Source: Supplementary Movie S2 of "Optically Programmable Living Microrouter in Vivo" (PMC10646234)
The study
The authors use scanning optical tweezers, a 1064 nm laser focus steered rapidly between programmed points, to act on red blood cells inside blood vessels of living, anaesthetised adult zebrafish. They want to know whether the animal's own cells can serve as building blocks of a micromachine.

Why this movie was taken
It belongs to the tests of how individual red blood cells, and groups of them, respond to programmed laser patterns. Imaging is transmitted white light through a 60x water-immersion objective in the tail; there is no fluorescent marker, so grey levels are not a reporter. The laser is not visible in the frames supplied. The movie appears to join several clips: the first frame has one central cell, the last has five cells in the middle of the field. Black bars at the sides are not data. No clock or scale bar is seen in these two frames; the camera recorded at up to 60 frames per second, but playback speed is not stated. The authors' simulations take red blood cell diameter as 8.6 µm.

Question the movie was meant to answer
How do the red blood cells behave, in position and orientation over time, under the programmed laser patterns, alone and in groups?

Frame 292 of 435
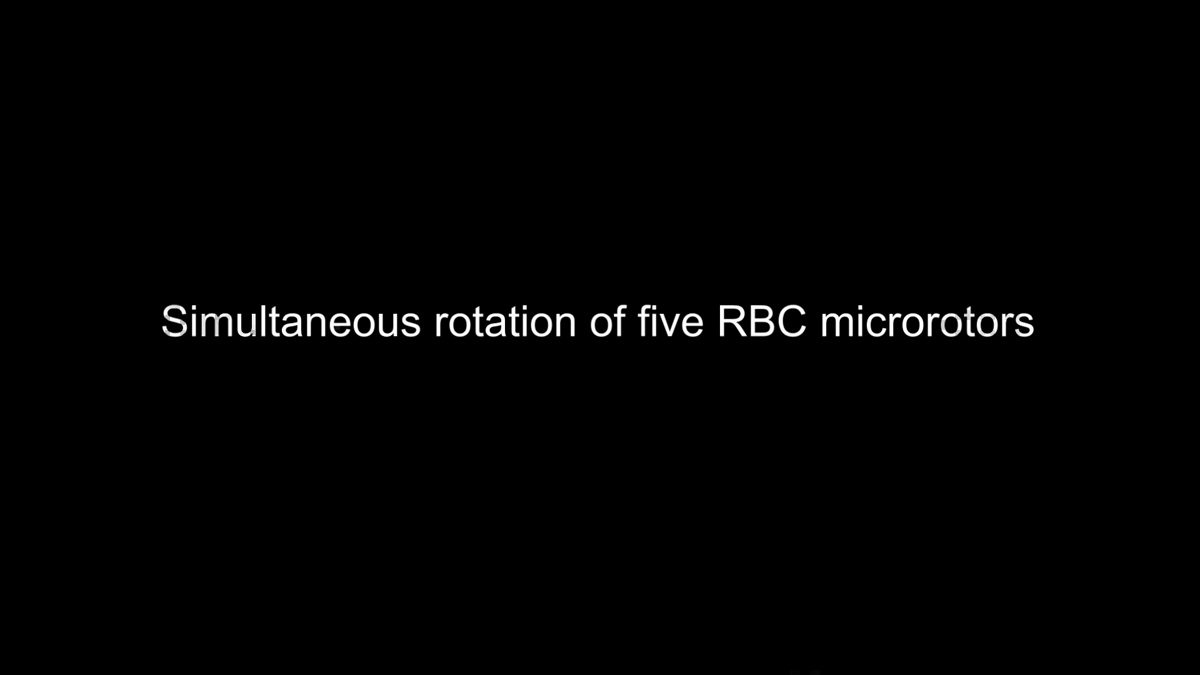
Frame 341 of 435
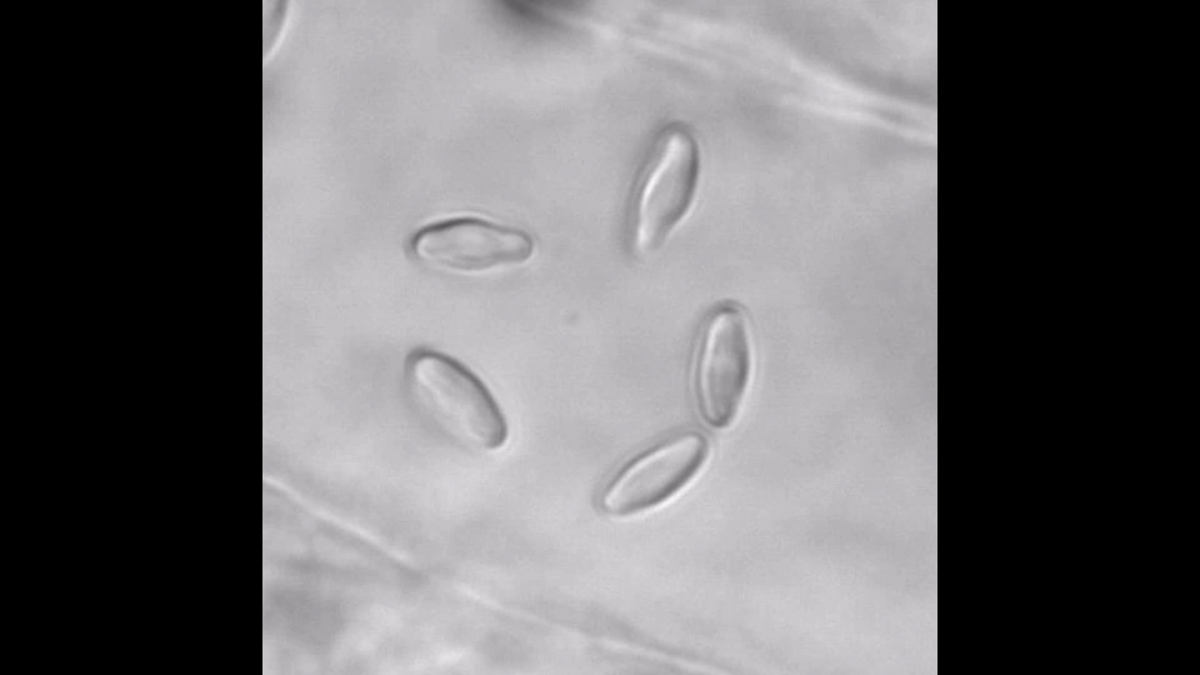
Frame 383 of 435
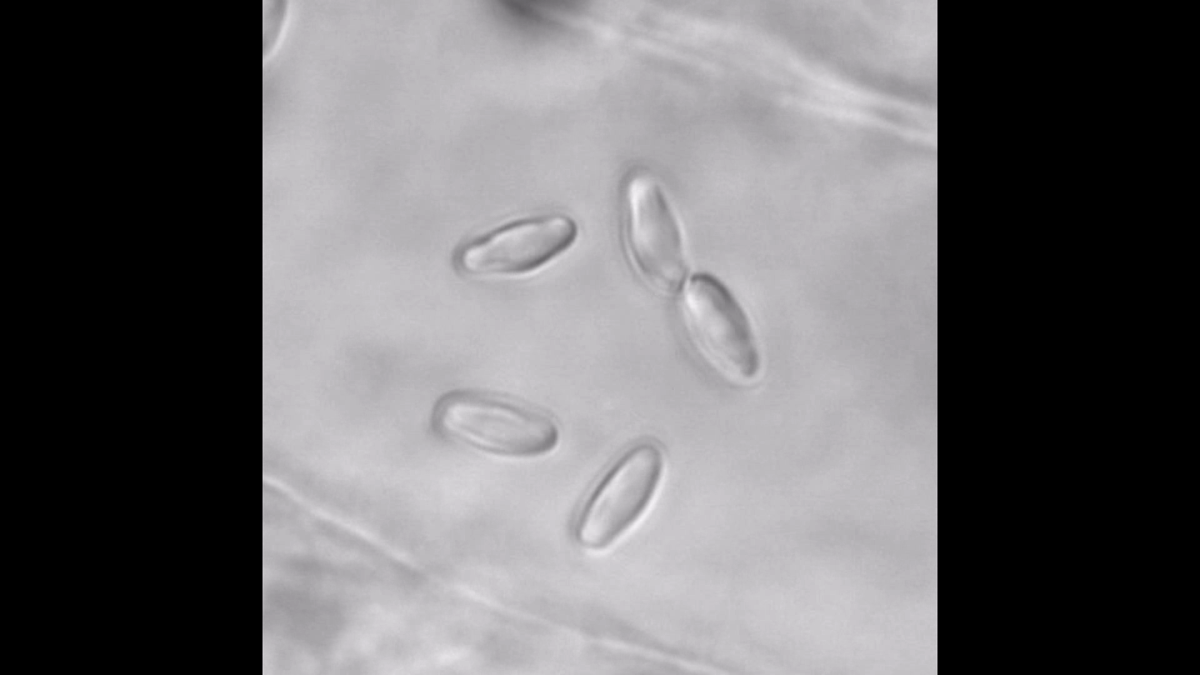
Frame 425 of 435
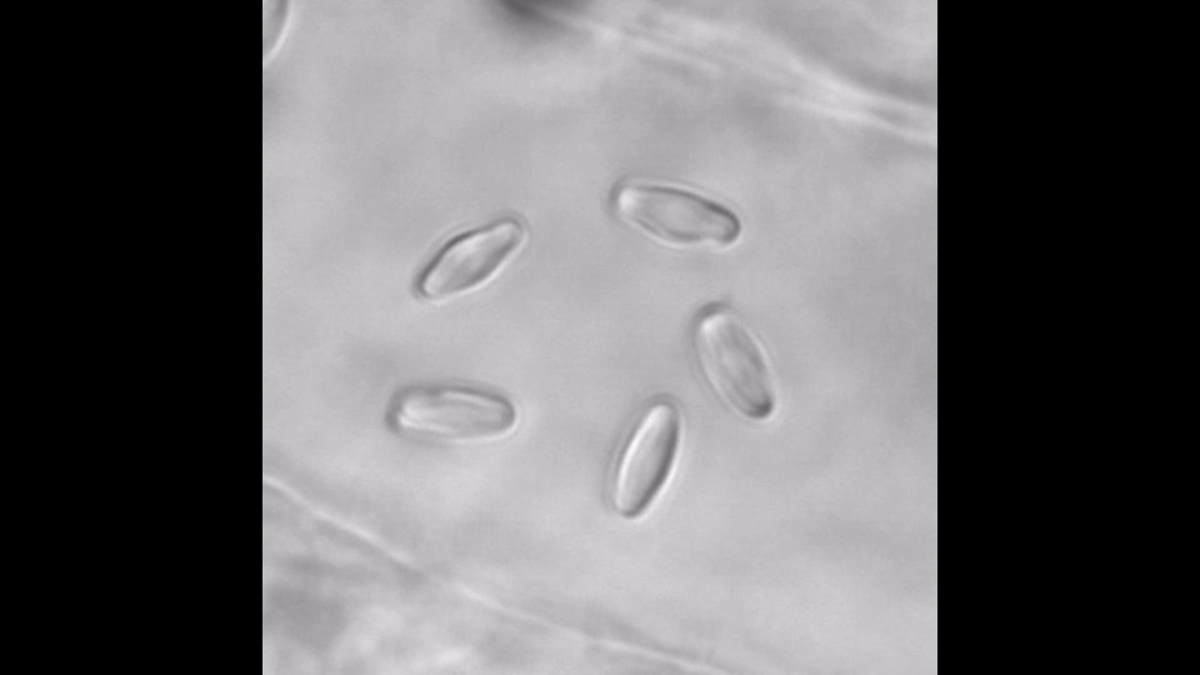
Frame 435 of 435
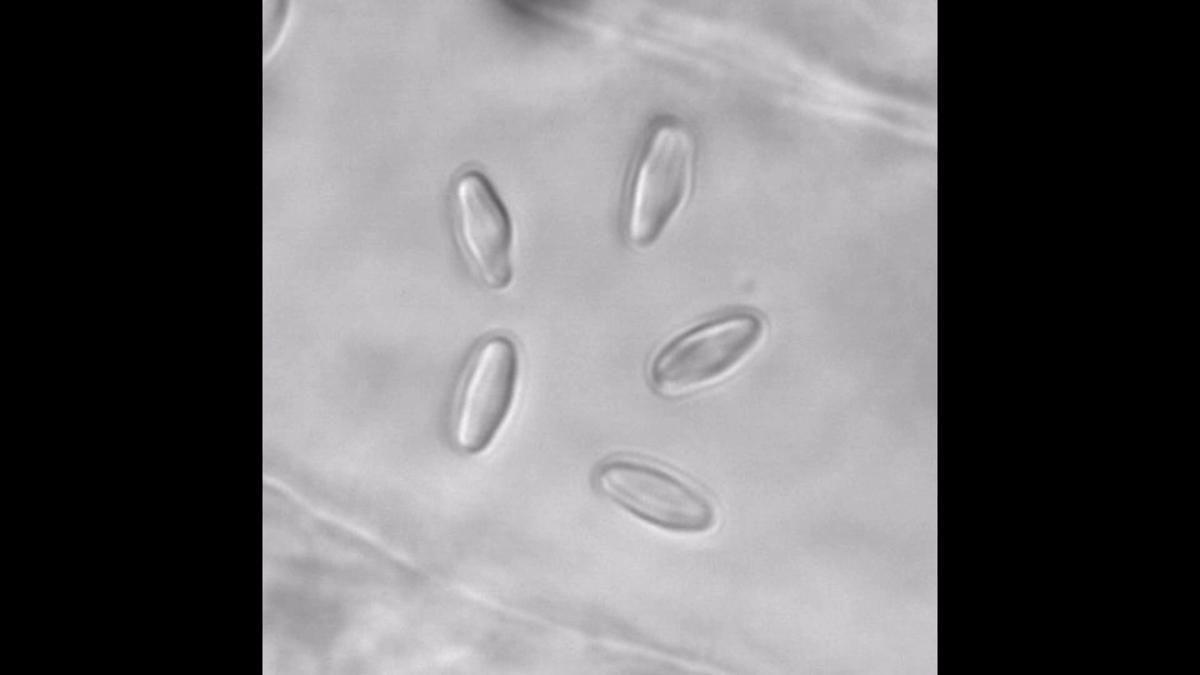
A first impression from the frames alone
A free particle circulates inside the ring and leaves through the gap beside the counter-rotating cell. Seen: a small faint particle lies inside the ring near the upper-left cell early in the clip (341-349). By my notes it passes the left-hand cells and crosses the ring. It lies beside the right-hand cell near 415 and is outside the ring above that cell at 435. Established: rotors in viscous fluid drag the fluid around them. Inner edges of clockwise rotors drive an anticlockwise path inside a ring, and two counter-turning neighbours pump fluid through the gap between them. Inference: the red cells act as a switchable pump, with reversal of one cell opening an exit. This is one particle and one pass, it is sometimes faint, and optical pull or slow plasma drift could contribute.

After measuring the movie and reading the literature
Spinning blood cells steer a speck out
One tiny speck is carried around inside a ring of five laser-spun red blood cells and is then seen outside, beside the one cell whose spin was reversed, which is what the authors built the ring to do and show with larger particles elsewhere in the paper.

The controls that would prove cause are missing: this clip has one particle, one pass and one reversal, with no rotation-off period, and no free speck outside the ring could be tracked for comparison. With that said, the observation stands. A faint speck lies 32 px from the ring centre at frame 341, moves down the left side, along the bottom and up the right side, a net 183 degrees anticlockwise by 403. An unseeded linker recovered the same course from 341 to 389. It then approaches the right-hand cell, is hidden for about ten frames, and a speck of similar contrast is outside the ring, between the right and upper cells, from 428. That these are one particle is inferred.

The cells give the order of events. All five turn clockwise, one turn in about 31 frames; the upper one slows near 397 and from about 404 turns anticlockwise while the other four continue. The speck leaves after that. Its path is not what uniform drift would give, and tissue shifts by under half a pixel.

Some results count against a tidy account. The speck had already moved out to 75 px and back to 45 px before leaving, it paused and slipped back twice, and its focus changed. A rotlet model sends it further out with the reversal than without, but at small rotor sizes not far enough to exit, and it cannot reproduce the first half turn. Optical pull or contact beside the right-hand cell is not excluded. I therefore call the interpretation partly supported: fluid pumping is likely, about 85%, and untested in this clip.

It is not new. The paper states that clockwise cells carry an inner target past five ports and that reversing RBC 1 exports it from port 5. It simulates this (Figure 1d), plots it for the same gap (Figure 3d), and repeats it through other ports (Figure 4a; Figure S5). Movie S3 shows it: in one clip the top cell turns opposite to the others and the target leaves by the same gap, and in another four of five targets have left by other gaps by frame 1426. An all-clockwise ring in Movie S4 keeps its one target. Figure 2f shows this arrangement without marking the speck. Earlier papers moved targets with optical rotors and redirected blood with spun red cells.

What remains is a small, single-particle corroboration of the authors' own claim. I score it low.

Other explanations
Main-cause alternatives (sum with the above to 100%):
1. Optical pull or contact carry by the right-hand cell during exit, 8%. For: the speck hugs that cell at 411-428 and the laser is invisible. Against: it circles at 40-75 px from the centre before that. As a contributor it is more likely and untested.
2. Background plasma drift, 4%. For: no outside particle to exclude it. Against: the path goes left and down, right, then up; tissue moves under 0.5 px.
3. Two different specks joined across 417-426, 3%. For: ten hidden frames. Against: one spot each side with similar contrast and continuing direction.
Noise or imaging artefact is below 1%.

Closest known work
PMC10646234 (source, opened): same five-cell ring, reversed cell, gap and mechanism; differs in using deliberate targets (RBC nuclei of about 1 um radius). Nearest known result.
PMC7375249 (opened by passages): spun red cells redirect blood microflow in vessels; no switched export from a closed ring in the passages read.
PMC6418258 (opened by passages): optical micro-rotors move a target by rotation rates and directions; artificial, not in vivo.
PMC10336088: listing only.
Left as new: nothing in mechanism; only that one unmarked speck follows the described path.

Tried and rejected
Simple blob detection was swamped by cell halos. Greedy tracking lost the speck at about 355-377, replaced by dynamic programming and checked by unseeded linking. Outside-ring tracer control: none found. Rotlet model for the first half turn: failed. No speeds in micrometres are claimed; scale not calibrated.

